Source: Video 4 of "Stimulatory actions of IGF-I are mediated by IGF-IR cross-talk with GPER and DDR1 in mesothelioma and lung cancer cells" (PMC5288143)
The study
The authors work with human IST-MES1 malignant mesothelioma cells and A549 lung cancer cells, and ask how the growth factor IGF-I acts through its receptor IGF-IR, the G-protein estrogen receptor GPER and the collagen receptor DDR1.

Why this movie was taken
It belongs to a set of 12 time-lapse videos of IST-MES1 cells, used to assess motility. Videos 1-6 concern IGF-I, collagen I (COL1) and a DDR1 inhibitor; Videos 7-12 concern IGF-I with IGF-IR or GPER knocked down. The exact treatment here is not known, and it may be a vehicle control. Single panel, grey transmitted-light-type images; no fluorescent marker is described. Cells were kept at 37 °C, 5% CO2 and imaged every 10 min for 8 h; the movie is played at 10 recorded frames per second according to the methods. No clock is printed. Scale bar 200 µm.

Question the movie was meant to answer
How much, and in what way, do the cells move and change shape over the recording under this treatment?

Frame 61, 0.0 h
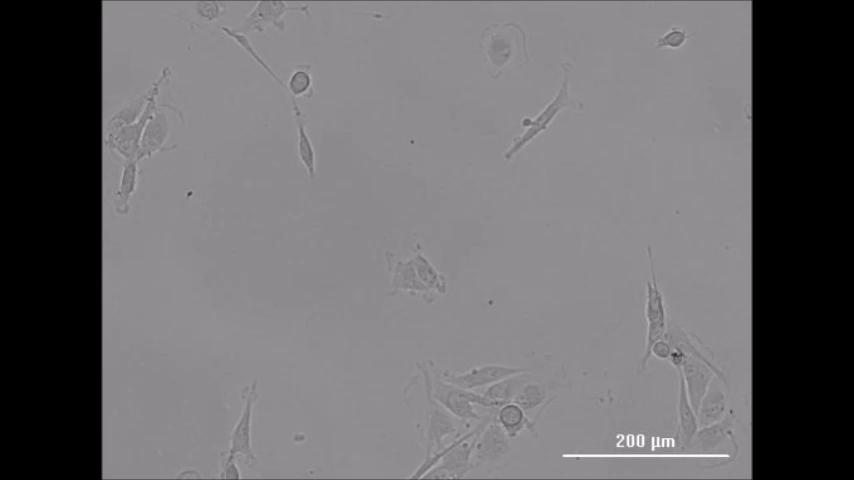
IST-MES1 mesothelioma cells crawl by pushing out actin-driven protrusions, gripping the substrate through adhesions, and using actomyosin contraction to pull the rear forward. The movie opens with the title "COL1 + DDR1 IN", so these cells have collagen I and a DDR1 inhibitor, and no IGF-I is named. From other work, collagen I activates DDR1, whose DDR1b form can work with integrin β1, talin and Rac1 to speed migration [PMC8928223]; DDR1 also associates with IGF-IR and tunes its signalling in breast cancer cells [PMC4599258]. The question is how far cells move and reshape when collagen is offered but DDR1 is blocked; one treated field cannot show by itself what the inhibitor does.

At the start the culture is sparse, with single cells and a few small groups separated by open substrate into which they could migrate. Many cells are already attached and polarised: spindle-shaped bodies carry long, thin processes, as in the cell above the right-hand group, whose drawn-out tip suggests a leading process or an unreleased tail. Others are flat, including one ringed by a broad, thin lamella with no obvious front. Several cells are round and sharply outlined, including one on the lower cluster; these may be entering mitosis, weakly attached or dying, and only later respreading, division or fragmentation would tell. A single frame shows shape, not direction or speed.

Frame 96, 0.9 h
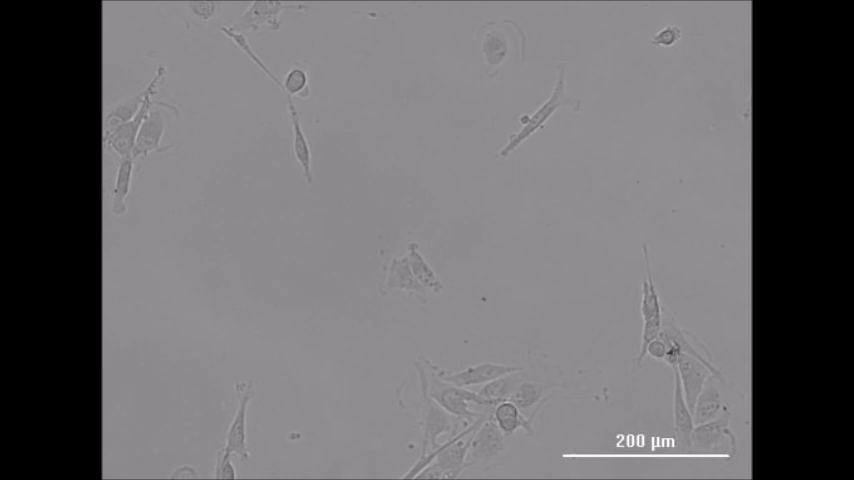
The round cell on the lower cluster swells out a second lobe. Through about 0.7 h it is a sphere with a small ragged bud on its lower side; by 0.9 h that side has become a smooth lobe, joined to the sphere across a waist. Anaphase elongation and early cytokinesis could look like this, with a RhoA-driven actomyosin ring pinching the equator. The lobe is unequal and grows where a bud already sat, so a large bleb, pushed out by cortical pressure, fits at least as well. Two respreading daughters would be needed to call it division.

Migration is slight so far. Most cells shift together, which is stage drift rather than crawling, and the spindle cells keep their long processes, suggesting stable adhesions. The small central pair does remodel: its edges extend and its outline becomes more angular, consistent with local actin protrusion without clear net travel. The round cell beside the right-hand group remains round, so its state is unresolved.

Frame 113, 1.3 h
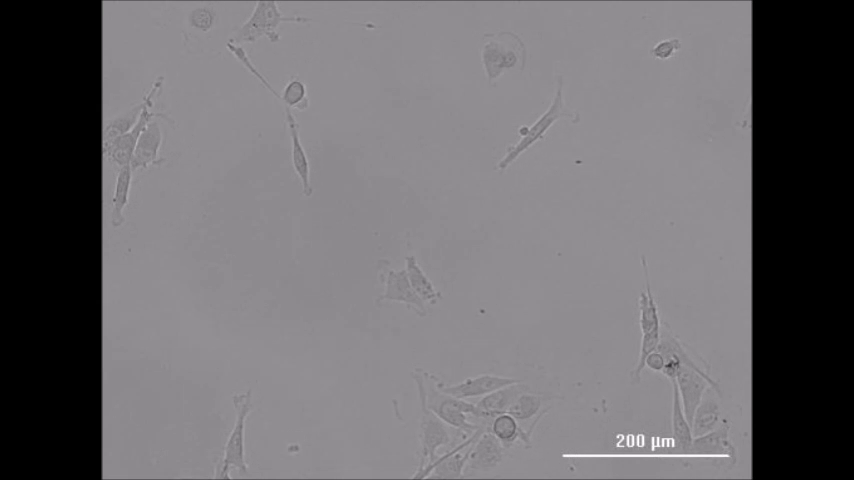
The round cell on the lower cluster takes its lobe back instead of dividing. Its waist is lost by 1.1 h, when it is a single elongated body, and by 1.3 h it is a sphere with only a small ragged skirt beneath it. A large bleb would behave this way: cortical actomyosin pressure pushes out a lobe where the membrane loosens from the cortex, and a rebuilt cortex pulls it back within minutes. Furrow regression could also explain this. The cell may still be in mitosis before anaphase, since it stays rounded, but weak attachment is possible too.

A lumpy, granular body about the size of a rounded cell fragment lies on the lamella of the broad flat cell at 1.3 h, touching its oval body. It was absent at 1.1 h, and its coarse texture is unlike the flat cell's own smooth interior, so it is probably a loose body resting on the cell rather than part of it.

Apart from shared stage drift, the spindle cells barely travel and keep their processes, so net migration remains low. The round cell beside the right-hand group is still unresolved.

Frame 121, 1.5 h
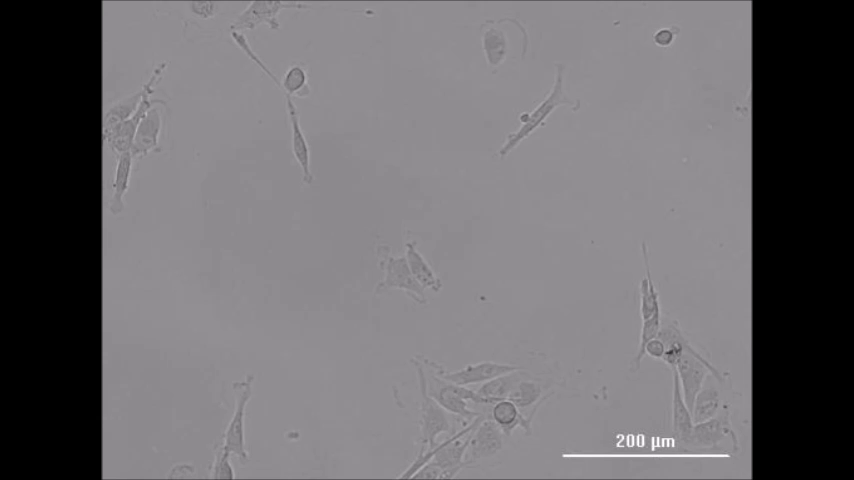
Edge and shape remodelling continues without clear net travel. In the central pair, one body is a granular spindle and its partner a flat, angular cell; a bright cleft separates their upper parts while they still touch lower down. The cleft changes little over this interval, so they are neighbours in contact rather than cells scattering. In the left-hand group, the right-hand cell has lost part of its thin lamella, so its edge lies closer to its body, probably as weakened protrusion lets contraction win.

The broad flat cell has its single oval body again, with the thin lamella still arcing out on one side. The granular body is gone and has left the flat cell's outline intact, which favours a loose body carried off by the medium. The small isolated cell near the upper right compacts from an irregular shape with bleb-like protrusions to a smoother, rounder one carrying a faint veil on one side, so it has probably retracted blebs or weak attachments.

The round cell on the lower cluster remains a smooth sphere, still consistent with pre-anaphase mitosis or poor adhesion. The spindle cells shift only with the shared stage drift.

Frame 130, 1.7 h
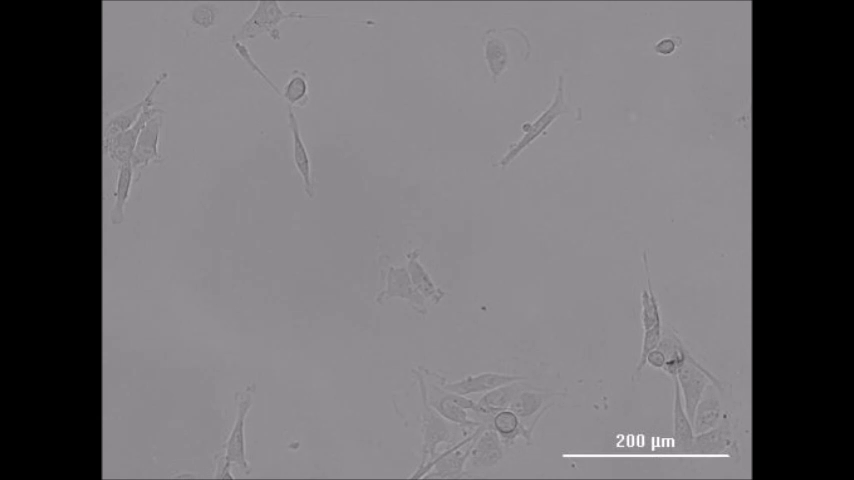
The right-hand cell of the left-hand group draws in most of its remaining lamella. At 1.5 h a thin sheet still bows outward past its body; by 1.7 h that edge is nearly straight, held between two anchored corners. Loss of protrusion with continued actomyosin tension along the free edge would give this taut outline. The body behind it does not travel.

The other cells hold their positions and most of their shapes. Debris on the substrate shifts by the same amount as the cells, so the displacement is stage drift, not migration. The spindle cells keep their long processes, including the fine one above the right-hand group, so their adhesions are probably holding. The central pair still touches and has not scattered, and the broad flat cell keeps its single oval body and arcing lamella, although its lower end is now drawn to a point.

The round cell on the lower cluster is still a smooth sphere, with no furrow. Many cultured human cells pass through mitosis in about an hour, so rounding for around 1.7 h, interrupted only by the transient lobe, makes delayed mitosis or poor adhesion more likely than a normal division. The round cell beside the right-hand group has neither respread nor fragmented, so its state is still unresolved.

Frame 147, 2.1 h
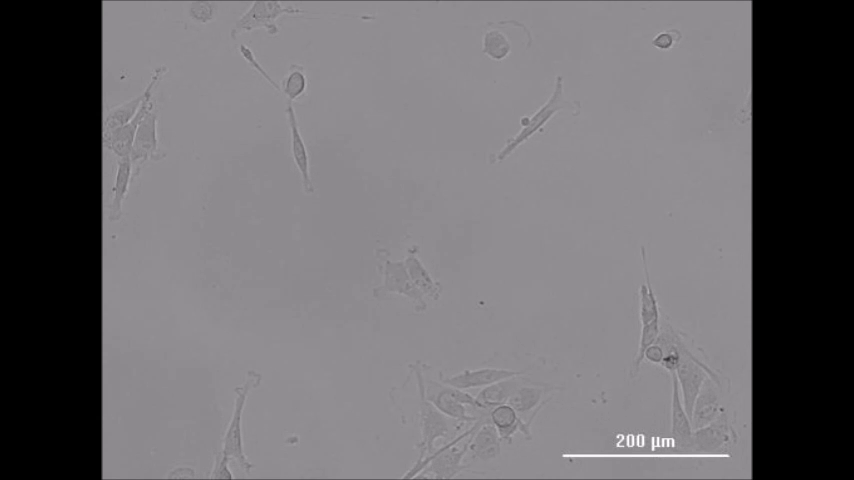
The broad flat cell releases its tapered end and its body moves forward a little. At 1.7-1.9 h the body narrows to a point away from the lamella; by 2.1 h it is compact and nearly round, and its centre has shifted roughly 5 µm toward the lamella side. Failing adhesions at the point, with actomyosin contraction, would do this: it is the tail-release step of crawling, though a short one. The thin lamella still arcs along the opposite side.

The long process reaching the oval cell near the upper left also begins to shorten faster. Its thickened outer end comes about 13 µm nearer the oval cell between 1.7 and 2.1 h, mostly in the last step, so an outer adhesion has probably given way. Before this it had crept in by only a few µm.

The spindle cell near the lower left extends its upper process by roughly 10 µm beyond stage drift and broadens the tip into a small fan, probably by branched-actin protrusion. Its body does not clearly follow, so this is extension rather than migration.

The round cell on the lower cluster is still an unfurrowed sphere, weakening the case for normal mitosis further. The round cell beside the right-hand group is unchanged.

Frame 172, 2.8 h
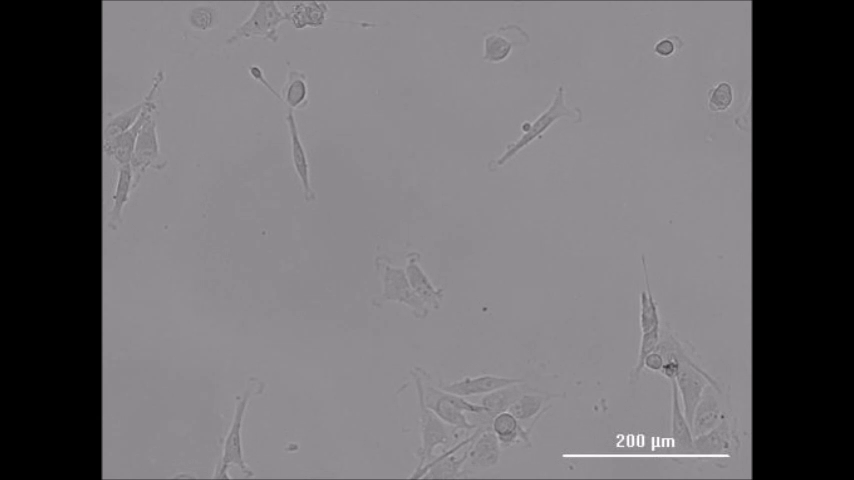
The long process near the top left is being drawn toward its oval neighbour, and its thickened outer end rounds into a teardrop. The tether shortens steadily from 2.1 to 2.8 h, closing the gap by roughly 15 µm beyond stage drift, while the bulb becomes more compact. Adhesion release at the outer end followed by actomyosin contraction would do this. The bulb can be followed back to the swelling that the process already carried, so it is not a new arrival, though the swelling could itself be a small cell body. The oval cell does not visibly advance.

The broad flat cell follows its released tail with another 4-5 µm of body movement toward its lamella, while the lamella's arc draws in closer and one corner of the body joins it. This weakens mitotic rounding and fits a short crawling step.

Some rounded cells come and go without crawling. One appears in open space at 2.4 h and is gone by 2.6 h, and by 2.8 h another, plus a lumpy clump, has appeared near the top. They are probably detached cells carried by the medium, and the clump could be dying cells.

The sphere on the lower cluster has still not divided or respread, and the other spindle cells keep their anchored positions.

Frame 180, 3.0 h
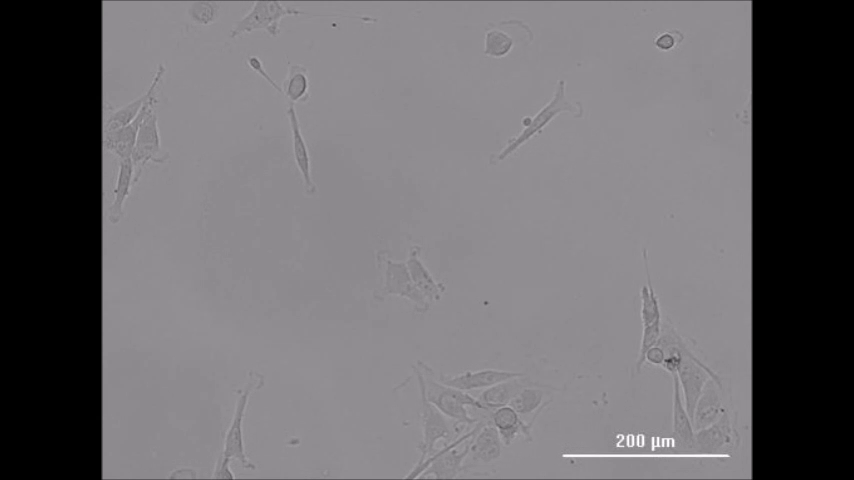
This step shows no new behaviour of the cells, because the view at 3.0 h repeats the one at 2.6 h: the cells, the stage position and even a drifting dark speck are the same. The apparent disappearance of the clump near the top and the round cell near the right edge is therefore only a return to a moment before they arrived, and the tether of the teardrop-shaped body seems to stop shortening for the same reason. Nothing here argues for a pause in contraction.

What the repeated view does show is the state just before the clump came. The flat cell near the top already has a long, thin process crossing open substrate, so the clump, when present, hides it rather than the process growing later. The sphere on the lower cluster is unfurrowed, and the spindle cells hold their processes.

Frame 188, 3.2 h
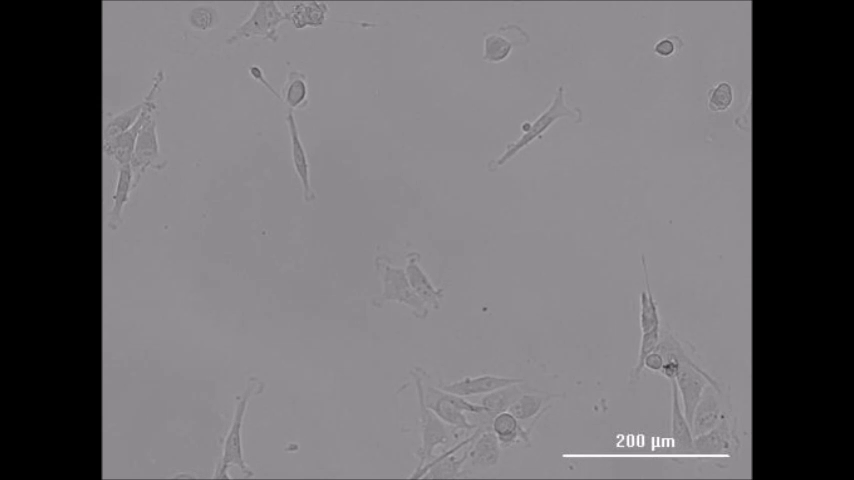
The cells again give nothing new here, because the view at 3.2 h repeats the one at 2.8 h. The lumpy clump beside the flat cell near the top and the round cell near the right edge are back in exactly the same places for that reason, not because loose cells returned or were tethered. They remain best explained as detached cells that drifted in once.

The teardrop-shaped body likewise sits where it was at 2.8 h, so its apparent new movement is not renewed contraction. The sphere on the lower cluster and the round cell beside the right-hand group are rounded, and the fine process above the right-hand group is extended, but this does not lengthen the time for which they have been seen that way.

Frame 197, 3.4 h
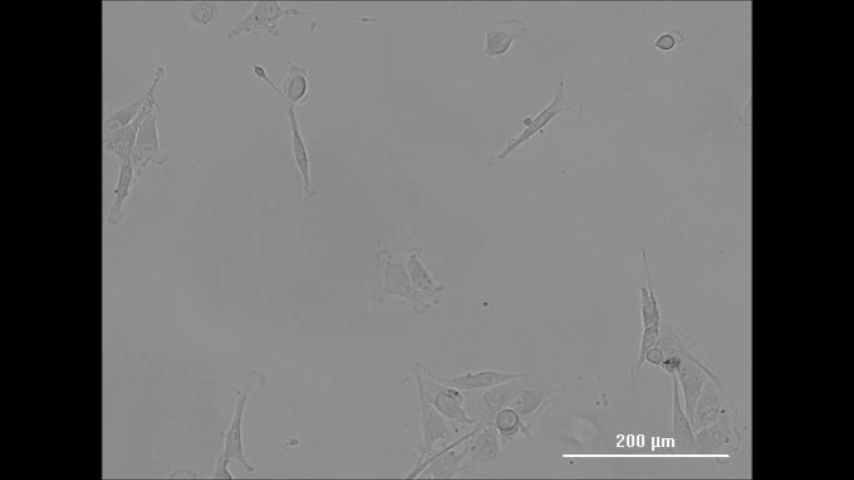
A slender cell in the lower cluster has probably withdrawn its long process. In the last distinct view before this one it lies as a dark-edged spindle beside a rounded neighbour; by 3.4 h roughly 40 µm of its far end is gone, and dark granules remain against the upper edge of the rounded body. Release of adhesions at that end followed by actomyosin contraction could do this within minutes. The cell could instead have slid under its neighbour or flattened out of contrast, so the loss must persist to be trusted.

The clump near the top and the round cell near the right edge leave without fragments or crawling tracks, which fits loose cells drifting in the medium. A blurred body beside the lower cluster is probably a cell floating above the focal plane.

The teardrop-shaped body sits about 7 µm nearer its oval neighbour, consistent with continued tether contraction. The sphere on the lower cluster still has no furrow, and the other spindle cells show only shared stage drift.

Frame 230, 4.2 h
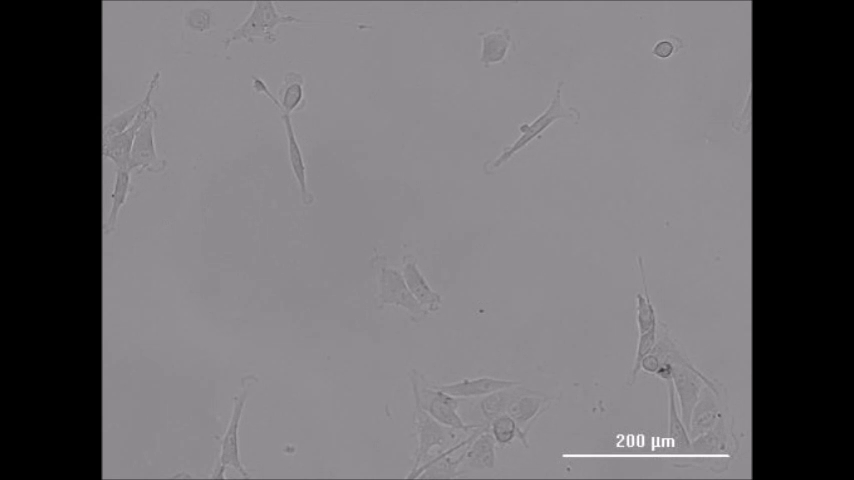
The broad flat cell loses its old lamella. The arc that stood clear of the body at 3.4 h folds down against it by 3.8-4.0 h, and at 4.2 h only short edges and corner points remain around an angular body that moves by no more than 1-2 µm. The sheet has probably collapsed as actin assembly or adhesion failed, rather than the body flowing into it.

The teardrop-shaped body keeps being reeled in: the gap to its oval neighbour closes by roughly 8 µm beyond stage drift between 3.4 and 4.2 h. Its outer point stays nearly fixed while the bulb slides inward and lengthens, so an adhesion probably still holds that tip as actomyosin contracts the tether. The oval cell itself does not travel.

The sphere on the lower cluster stays round through 4.0 h, then at 4.2 h is drawn out into two lobes with a line between them, much like its shape at 0.9 h. A second large bleb or an early furrow would fit, and only two daughters would establish division. In the central pair, the cleft between the cells lengthens downward, so their contact shrinks.

The slender process has not returned, which strengthens retraction. A round cell seen only in open space near 3.8-4.0 h was probably floating. The other spindle cells keep their positions.

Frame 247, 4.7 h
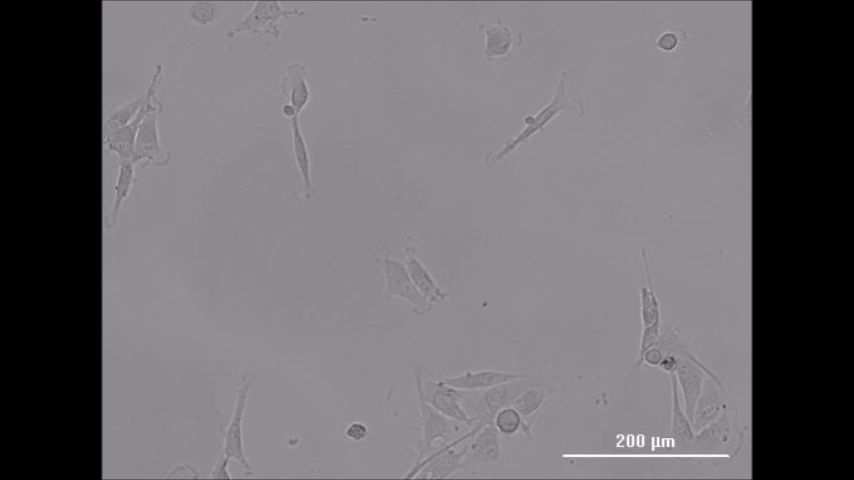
The reeling-in of the teardrop-shaped body ends in a sudden collapse. At 4.2 h its tip is still held out on the tether; by the first view at 4.5 h the tether is gone, and a compact round body sits against the base of the oval cell, about 50 µm from where the tip was, after allowing for stage drift. The earlier pull closed only about 8 µm in 0.8 h, so the last tip adhesion probably failed and stored actomyosin and membrane tension snapped the process back. The oval cell lengthens toward the junction, and a thin sheet now shows clearly along the flank that the tether had pulled on; its cap of lamella does not advance. Released membrane and actin could feed this sheet.

The broad flat cell starts to respread: small crescent-shaped lamellae stand out at several edges by 4.5-4.7 h. The lower-left spindle cell does the reverse, as its fan shrinks and its tip falls back by several µm.

The sphere on the lower cluster is smooth and sharply outlined again by 4.5 h, so the two-lobed shape at 4.2 h was not a completed division. Poor adhesion or mitotic arrest remains likelier than normal division.

A lumpy round cell appears in open space only at 4.7 h and is probably floating, possibly dying. The other spindle cells stay anchored.

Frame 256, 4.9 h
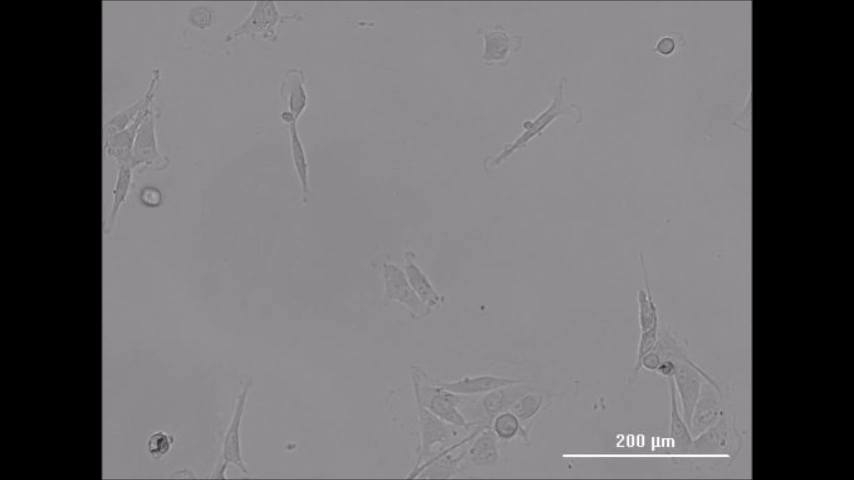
The attached cells hold their adhesions and do not migrate measurably over this interval. Spindle cells, clusters and fixed debris all share one small stage shift, and the fine process above the right-hand group is still extended. The body that snapped back stays compact against the base of its oval neighbour. It neither re-extends nor spreads, so the collapse has lasted, with no sign yet of new protrusion.

The large displacements belong to unattached cells. The lumpy cell has left its open spot, which supports floating, and a similar dark, blotchy cell with a small bulge now lies beyond the lower-left spindle cell. If it is the same cell, the medium carried it roughly 240 µm, though two different cells are possible. Its clumped interior and bulge suggest dying, but do not prove it. A second round cell newly beside the left-hand group has a pale centre and thick rim, so it is probably above the focal plane.

The sphere on the lower cluster and the round cell beside the right-hand group still neither divide nor respread.

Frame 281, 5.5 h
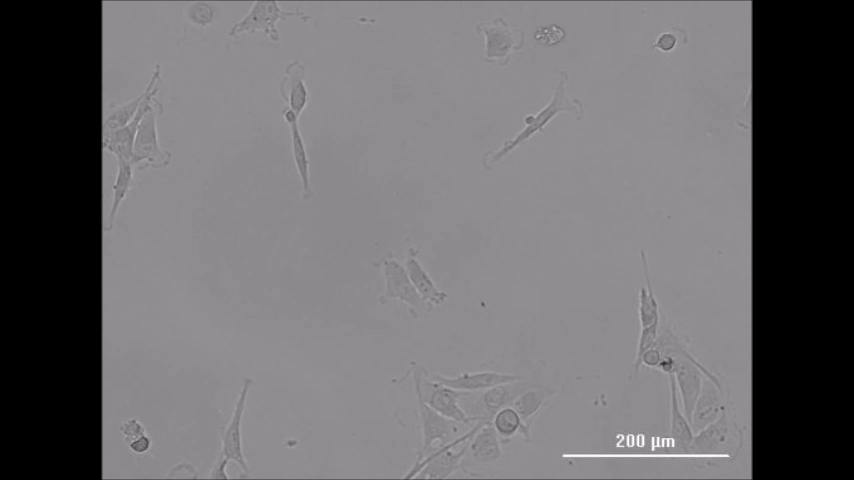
Attached cells remodel their edges more than they travel: clusters and fixed debris share one small stage shift, and most long processes stay anchored. The lower-left spindle cell loses the small fan at its upper tip. The fan is still forked at 4.9 h, but is narrower by 5.1 h and a thin point by 5.3-5.5 h, with the tip about 5 µm farther back while the body stays put. Branched-actin protrusion there has probably collapsed and the tip is slowly retracting, so the earlier extension has not led to migration.

The rounded remnant of the collapsed process slides from the side of the oval cell into the junction between it and the spindle cell beneath, becoming a bead in line with them by 5.5 h. Tension along that axis could pull it in. The oval cell's cap of lamella also edges outward by about 5 µm, and the broad flat cell keeps widening its new lamellae.

Beside the right-hand group, dark granules rearrange into a ragged clump along the smaller rounded body. Condensed material in a dying cell or adherent debris could do this; the neighbouring sphere remains intact.

The blotchy cell and the out-of-focus round cell are gone by 5.1 h, and new lumpy bodies appear at 5.5 h, supporting passive floating. The sphere on the lower cluster has still neither divided nor respread.

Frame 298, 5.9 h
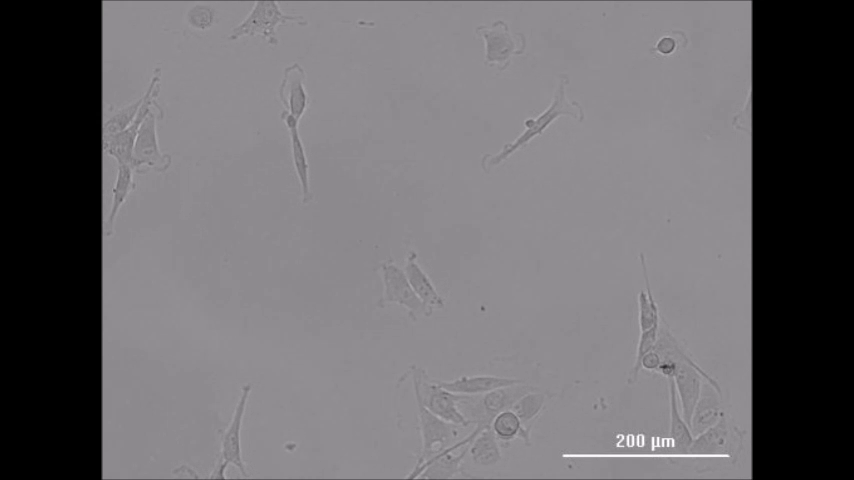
The attached cells are still reshaping locally rather than migrating. In the central pair, the narrower cell tidies its lower end: the small ragged lobes seen through 5.7 h are mostly gone by 5.9 h, leaving a smoother, tapered tip. Local protrusions have probably been drawn back after losing grip, by reduced actin assembly or actomyosin contraction. The tip also sits a few µm farther out beyond the shared stage shift, too little to call an advance, and the body does not follow.

Beside the right-hand group, the dark clump flattens from a ragged, upright shape into a bar across the small rounded body. This could be debris moved by the cell surface beneath it or condensed material in a dying cell. The adjoining sphere stays intact.

The lumpy bodies near the top and lower left vanish by 5.7 h without tracks, again fitting loose cells. The sphere on the lower cluster, now rounded for nearly 6 h, still neither divides nor respreads.

